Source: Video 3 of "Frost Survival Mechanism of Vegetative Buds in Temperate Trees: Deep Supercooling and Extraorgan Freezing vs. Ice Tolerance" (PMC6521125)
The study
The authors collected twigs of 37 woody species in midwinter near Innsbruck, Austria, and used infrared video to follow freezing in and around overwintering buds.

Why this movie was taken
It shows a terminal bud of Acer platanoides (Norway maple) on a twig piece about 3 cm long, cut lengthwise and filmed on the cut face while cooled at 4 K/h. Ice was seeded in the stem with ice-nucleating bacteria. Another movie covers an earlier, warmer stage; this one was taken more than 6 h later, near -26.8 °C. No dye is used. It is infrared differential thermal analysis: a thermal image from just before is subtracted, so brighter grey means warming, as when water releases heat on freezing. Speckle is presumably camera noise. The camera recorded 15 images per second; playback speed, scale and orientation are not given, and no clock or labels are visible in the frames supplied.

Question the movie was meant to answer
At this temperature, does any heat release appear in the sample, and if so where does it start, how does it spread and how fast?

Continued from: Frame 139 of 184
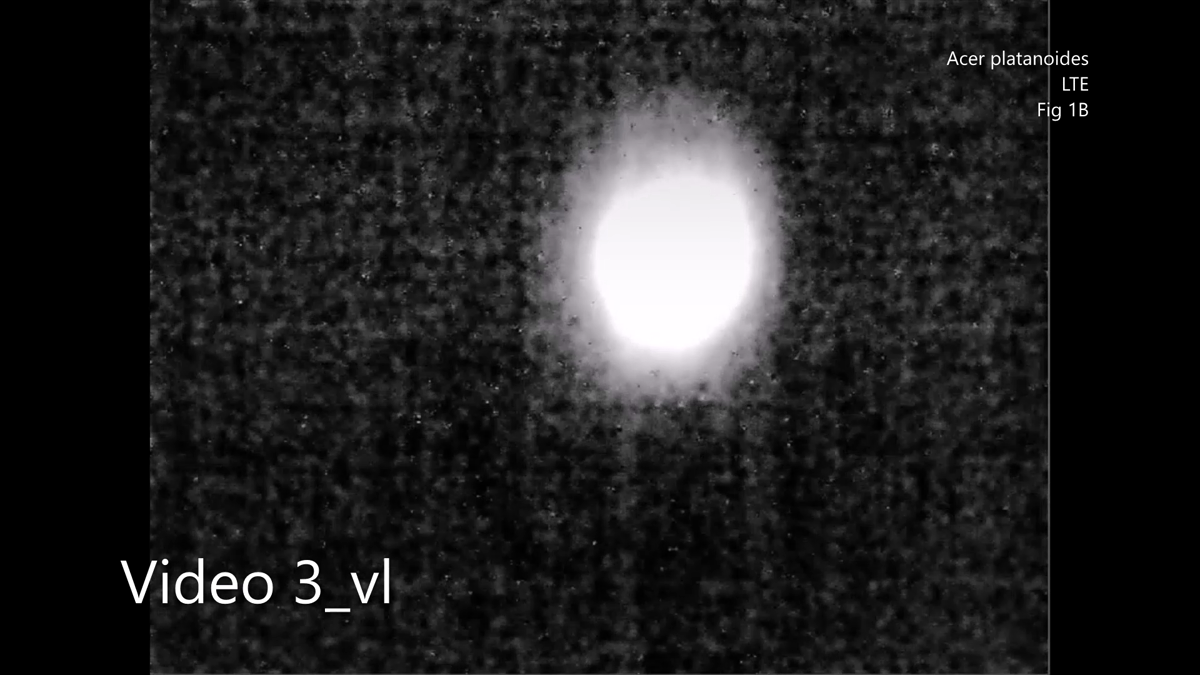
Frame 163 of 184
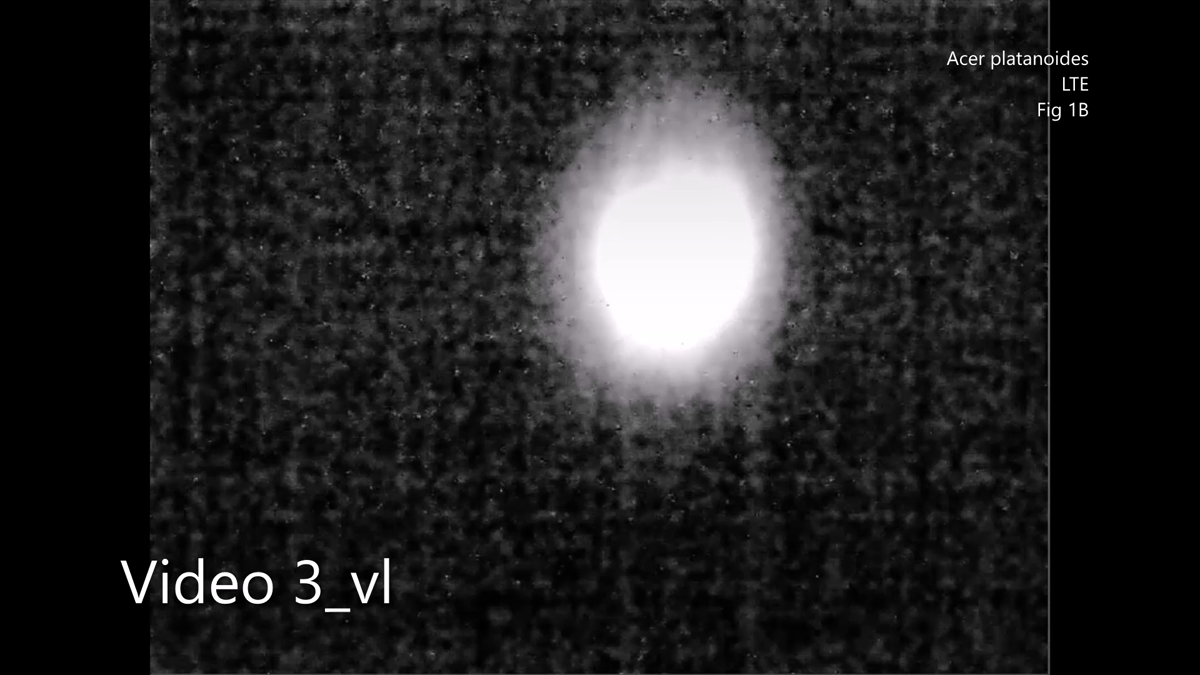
The second burst has passed into slow heat drainage: latent heat from the two frozen units keeps soaking into the bud around them, and no third compartment is freezing. The halo widened gradually and became warmer near the core, most clearly beyond both ends of the frozen mass, while the core's edge stayed almost still along the flanks. At the tipward end the edge became slightly uneven and nudged outward on the side that froze last, but this was small and gradual, so conduction explains it as well as a last remnant freezing.

A nearly fixed edge beside a spreading halo suggests that heat reaching that boundary now roughly matches heat leaving it. Stored heat could supply this, as could residual water freezing slowly as the tissue cools; saturation hides which. The halo is longest toward the bud tip, as identified from the companion movie's outline, where it probably follows the scales and other tissue narrowing to the apex. At the other end it reaches only the bud base. The stem still shows no burst, so the exotherm stays confined to the bud's supercooled tissue.

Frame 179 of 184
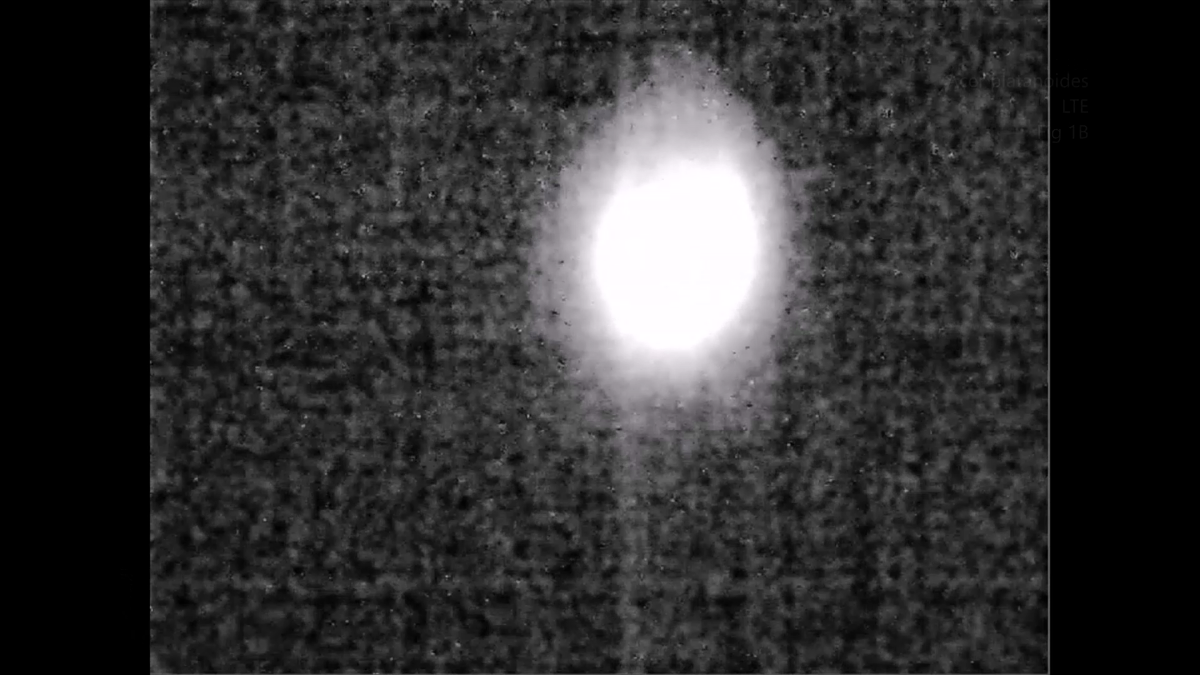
Heat from the two frozen units is still spreading through the bud, and no third compartment has frozen. The halo now tapers to a blunt point that fits the bud tip outlined in the companion movie, while its flanks have hardly moved, so heat is filling the narrowing space within the scales.

At the tipward end the core's edge advanced on both sides, but farther on the flank that froze last, which makes it slanted. The first mass therefore gives no sign of cooling here; its neighbour simply sends more heat toward the tip, from storage or residual freezing. The field brightened again during this interval, which exaggerates the advance, and the core's row shading faded as the display saturated.

The middle of the twig changed from slightly darker than its surroundings to slightly brighter, with a brighter straight streak along one line of it. Slight twig warming is possible. However, the reversal spans the visible length of twig almost together, without a moving front, and coincides with the field's brightening; twig contrast also reversed briefly in the companion movie before any visible stem front. The streak follows image columns and has a weak counterpart beyond the bud tip, so part is sensor pattern. The stem gives no convincing exotherm.

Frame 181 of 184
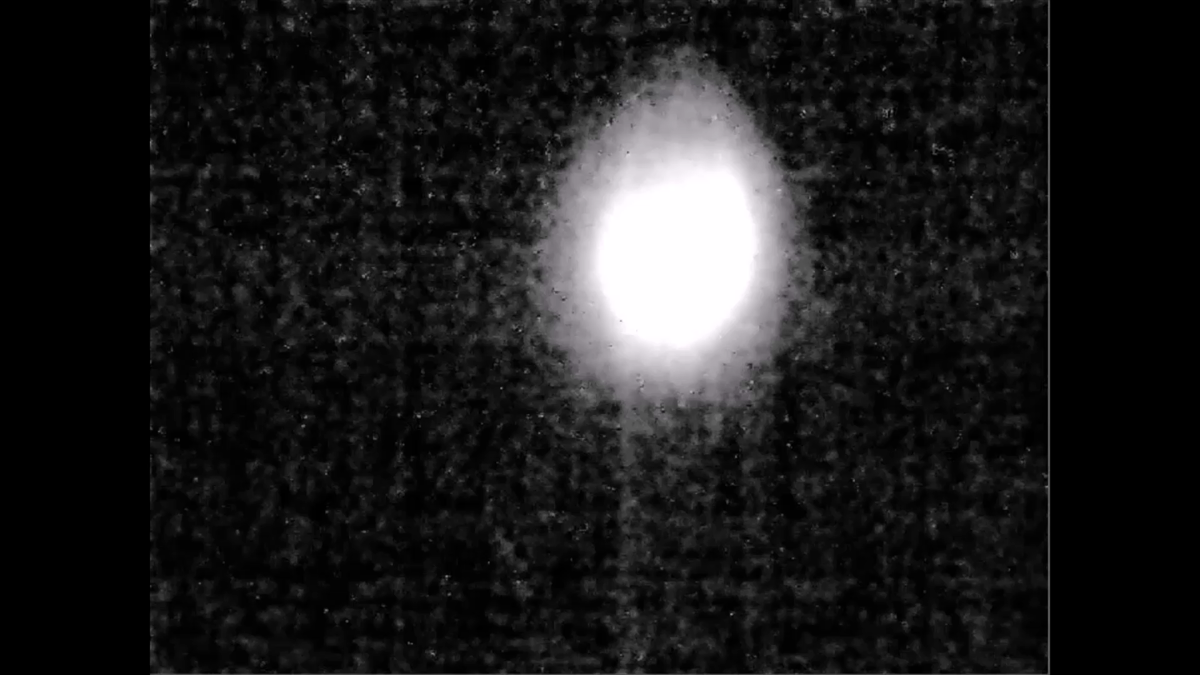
The two frozen units are probably still passing stored heat to the surrounding bud, with no sign of a third compartment freezing. The warm core has drawn in slightly all round, most at the slanted end on the side of the first mass.

However, the whole field darkened in a single step, too fast and too widespread for tissue cooling, so a camera or reference shift explains this retreat. Such a shift moves the core's edge farthest where temperature falls off most gently, as it does at that end. Measured against the darker field, the warm mass has not shrunk, and it still reaches farther toward the bud tip than before the last field-wide brightening. The slant is therefore not evidence that the older unit is cooling.

The tapered halo kept its shape despite the darker field, so bud tissue around the frozen units remains warmed out to near the tip. The middle of the twig stays slightly brighter than its surroundings, including the straight streak, although the general brightening has gone. Slight warming of the twig is therefore possible, but it is weak and has no front, and the streak follows image columns, so there is no convincing evidence of freezing in the stem.

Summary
A dormant Norway maple bud holds an embryonic shoot whose water can supercool while ice occupies the stem. In other woody species, a barrier at the bud base keeps that ice out. Here, near -26.8 °C, supercooled water froze abruptly, and the heat marks the low-temperature exotherm. A faint spot (frame 3) became clear freezing by frame 7, and ice filled a first oval unit stepwise by frame 25. Heat then soaked into surrounding bud tissue, and no new unit froze through frame 73. By frames 91-97 part of the first unit was cooling while a second unit beside it began to freeze, mostly finishing by frames 109-115. Heat then spread through the bud until the end. Every thermal image is shown twice, so the 184 frames hold only about 90 different images. If these are consecutive camera images at 15 per second, the first unit took about 0.7 s, the second began about 3 s after the first and took about 0.7 s, and the movie spans about 6 s; playback speed is unknown. The freezing was probably in the shoot primordium, and probably lethal.

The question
The movie answers most of it. Heat release clearly appears: frame 7 confirms the faint start in frame 3. The companion movie of the stem-freezing stage outlines this bud in what appears to be the same position. Against that outline, the burst began inside the scales, in the basal part of the inner bud. It jumped tipward and filled one unit about half a twig width long (frames 9-25), then entered an adjacent unit (frames 91-111), with slower conduction between and after. The final halo fits the bud's outline, tapering to its tip. The stem's earlier freezing drew a strong front in the companion movie; no such front appears in the twig here. From about frame 165 the twig's middle turned slightly brighter than its surroundings. This began with a field-wide shift and partly follows image columns, but persisted at frame 181 after the field darkened, so slight twig warming remains possible. Absolute speed is not settled, as scale and playback speed are missing, and tissue identity rests on position.

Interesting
1. Freezing came in two bursts separated by a pause. The units may be separated by an imperfect ice barrier, perhaps between leaf primordia. I am fairly sure of two bursts and that both lie within the scales, unsure which organs they are. Registering thermal images with a photograph and histology of the same cut face, across many buds, would test this.

2. Both bursts began toward the basal end, nearest the frozen stem (frames 3 and 91-97). Ice may therefore have breached the basal barrier, perhaps twice, rather than nucleating inside. I am confident of the end, not of the route: in Norway spruce, ice nucleated inside the primordium and did not enter through the crown (PMC5725666), and cutting could have damaged the barrier here. Compare intact buds, and excised primordia with and without ice contact at the base.

3. The second unit froze after its neighbour had warmed its flank. This makes independent nucleation less likely, but does not separate ice crossing between units from a second entry at the base; moderate confidence. Separating the units with a thin ice-proof film, then staining each for viability, would show whether crossing is needed and whether one could survive alone.

